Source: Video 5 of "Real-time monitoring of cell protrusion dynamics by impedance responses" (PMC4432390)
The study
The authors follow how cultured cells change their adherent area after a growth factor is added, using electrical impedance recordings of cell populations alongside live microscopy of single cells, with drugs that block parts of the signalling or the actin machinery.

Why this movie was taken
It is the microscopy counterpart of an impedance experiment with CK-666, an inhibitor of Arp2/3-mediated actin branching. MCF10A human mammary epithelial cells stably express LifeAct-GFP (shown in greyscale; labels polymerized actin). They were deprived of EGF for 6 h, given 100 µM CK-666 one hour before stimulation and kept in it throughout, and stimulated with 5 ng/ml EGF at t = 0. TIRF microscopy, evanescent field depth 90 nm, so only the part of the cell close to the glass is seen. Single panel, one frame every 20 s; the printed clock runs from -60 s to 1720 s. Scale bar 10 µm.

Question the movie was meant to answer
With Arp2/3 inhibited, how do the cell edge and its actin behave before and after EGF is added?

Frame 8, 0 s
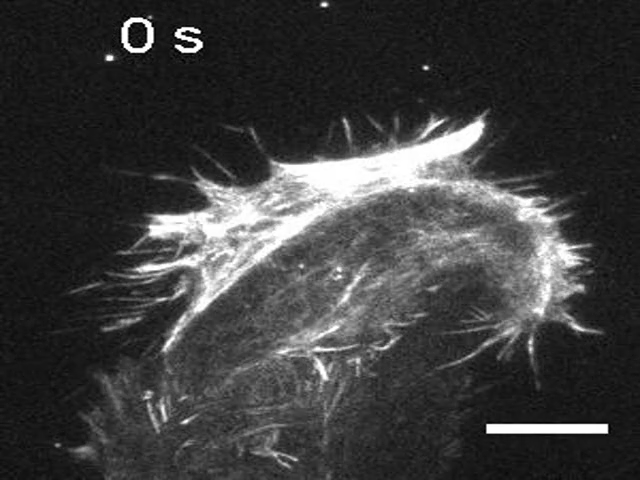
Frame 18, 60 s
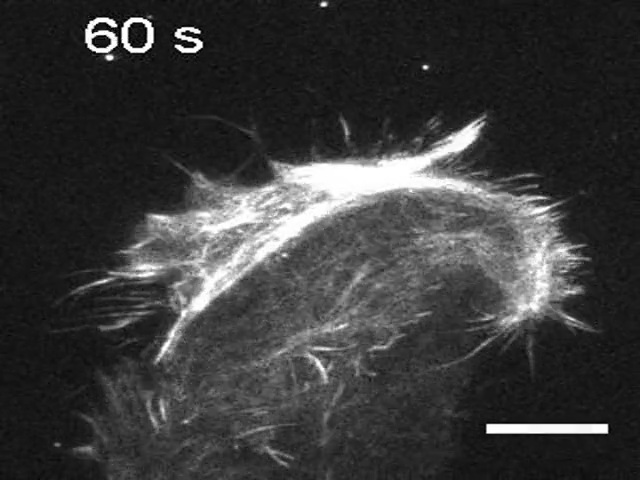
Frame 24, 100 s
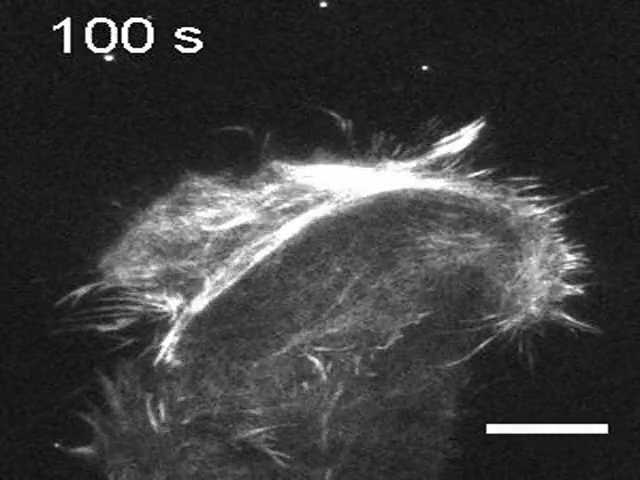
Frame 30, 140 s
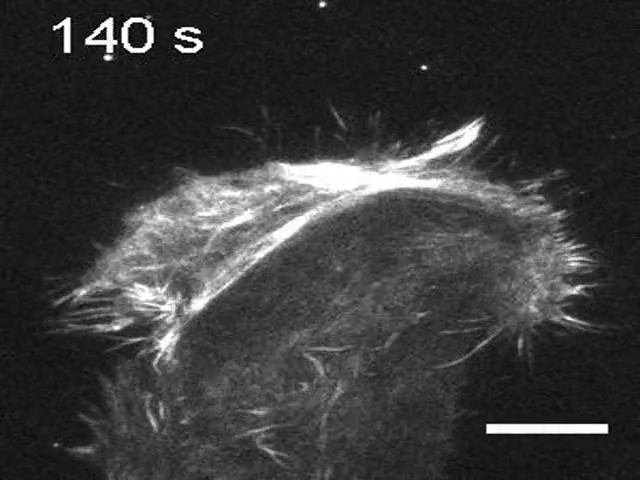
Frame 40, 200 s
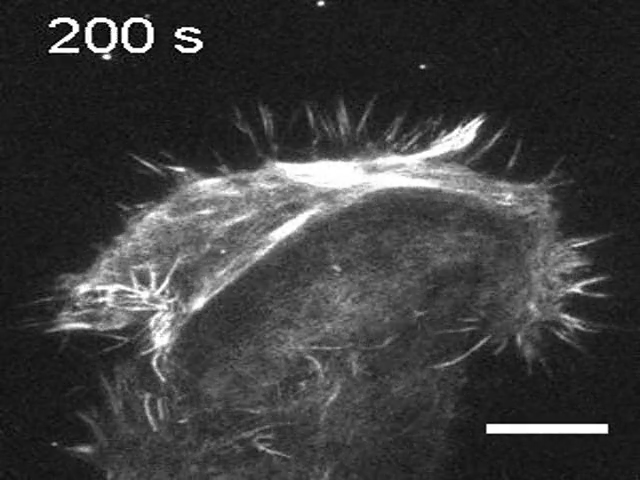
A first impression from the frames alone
Actin puncta reappear repeatedly at almost one fixed spot. Seen: a single or paired bright dot shows within about 1 µm of the same place at 0-40 s, then at 240, 440, 580-600 and about 1160-1200 s, and is faint or absent in several frames between. It sits apart from the two large puncta fields and the notes do not follow it. Inference: this may be a long-lived site of repeated actin assembly, such as a clathrin plaque or endocytic hotspot, a podosome-like core, or an organelle or midbody remnant that bobs into the TIRF zone. Such structures often use Arp2/3 in other cells, so repeated assembly in CK-666 would be notable. The dots exist before EGF could act, so EGF need not cause them.

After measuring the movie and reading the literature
An actin spot that keeps relighting in place
At one site in one human breast cell treated with an Arp2/3 inhibitor, tiny actin-labelled dots lit up in eight separate episodes within half an hour, far more often than chance would put them together in the dim part of that cell; whether actin is really being rebuilt there each time was not tested.

What this movie cannot do should come first: it cannot say whether actin is rebuilt at this spot or merely moves in depth, because it has one label, TIRF only, and no matched untreated cell. The observation itself holds, for one site in one cell.

In the dim central part of this CK-666-treated cell, tiny dots keep returning to one place. The file holds 90 distinct images. Debris specks show stage drift of about 7.7 px; the dots share it, so they belong to the sample. After correction they lie at two positions 0.53 um apart, with about 0.1 um scatter in x (the y scatter is narrowed by my split). Signal exceeds threshold in 49 of 90 images, in eight episodes from -40 to 1640 s. The first precedes EGF, though it sits near bright fibres.

Within the dim zone this is not chance: 13 of 22 events fall in one 1 um radius disk, where 5,000 random placements never exceeded seven, and no other dim position passes one episode. It is not unique in the wider view. Positions in the bright puncta field reach five episodes, and a chain-tracking detector scores this site at three plus three but two other places at five and four, which I did not inspect. Nor are the gaps proven dark: averaged gap images leave z = 2.5-3.0 at the upper position.

I favour a lasting basal structure with repeated actin assembly (about 0.55). The two positions have uncorrelated signal (r = 0.08), which does not suit one body bobbing in depth. Vertical motion of two bodies, or one that also shifts sideways, remains a serious rival (about 0.30).

One of five other movies has a weak counterpart: a dot in the HGF movie, without CK-666, keeps a nearly constant position, but surrounding positions score as high. The other four show none, on shorter and less suitable recordings.

In the source paper, Fig. 6, the supplement and the text passages read do not report these dots. The nearest known result is in the same cell line: immobile basal compartments that appear, vanish and show actin bursts of a few minutes, though larger than these dots. What is left as new is the repeated firing at one site under CK-666. That does not show Arp2/3 independence, since residual branched actin and bright clusters can survive the drug. It is a modest new case of a known kind.

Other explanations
1. Vertical movement of lasting actin-coated bodies through the 90 nm field: about 0.30. For: TIRF alone cannot separate depth from amount; the possible faint gap signal fits it. Against: two positions with uncorrelated signal (r = 0.08) do not suit one body moving only in depth, and site intensity does not follow debris or central brightness (high-passed r = -0.08, 0.19, 0.08), so it is not global focus. Two bodies, or one that also shifts 0.5 um sideways, remain possible; both positions are lit at once in only 4 images.
2. Separate vesicles repeatedly docking at one place: about 0.10. Not testable at 20 s without a membrane marker.
3. Unrelated dots by chance: under 0.02 within the dim zone; the null assumes independent, uniform events.
4. Camera pixel, dust, compression or stuck debris: about 0.03. The dots follow stage drift. Debris specks fade slowly (one from 115 to about 41) but do not blink.
5. EGF response: EGF is not needed for the first episode, with the caution that this episode sits near bright fibres. Any change of rate by EGF is untestable with 60 s of baseline.
6. Podosome-like core: part of the broad class; no ring or cluster, no marker.
7. Caused by CK-666: untested; no untreated matched cell. The weak HGF case is compatible with the drug not being needed.

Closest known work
NEAREST: PMC5483015 (opened; section and passages read), actin-shelled IQGAP1 compartments at the basal cortex of MCF-10A. Same: cell line, basal position, restricted lateral movement, appearance and disappearance, actin bursts of a few minutes, some without disassembly. Differs: 1.18 um mean diameter, IQGAP1 and membrane markers, no CK-666 in the passages read. Left as new: eight episodes in 30 min at one site, two positions 0.53 um apart, in the presence of CK-666, in one cell.
PMC3062526 and PMC3323523 (opened, passages): persistent clathrin structures in NIH-3T3 host repeated scission events, with transient lifeAct foci. Differs: about 20-30 s actin build-up, no CK-666.
PMC5708734 (opened, passages): ventral Lifeact clusters in NRK; 50-200 uM CK-666 leaves about 20% and 7% of them, bright ones tending to remain. Most move.
PMC9576739 (opened, passages): CK-666 enlarges flat clathrin structures; most lose branched actin, some keep it. Electron microscopy.
PMC5511353 (opened, one passage): clathrin plaques as actin-controlled hubs. PMC2731173 (not opened, search entry): pits versus plaques.

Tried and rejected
Treating 279 frames as independent (90 are). Measuring the dark level from frames picked for low signal: biased; replaced by contiguous windows, themselves chosen post hoc, which gave z = 2.5-3.0 at the upper position. A regular rhythm: none clear. Site (424, 272) in the bright field as a second example: it counts 5 episodes, but the montage shows crowded texture and a fibre. HGF spot (307, 251): continuously lit, then replaced by another, not blinking. Not followed up: chains at (184, 422) and (424, 313) with 5 and 4 episodes.

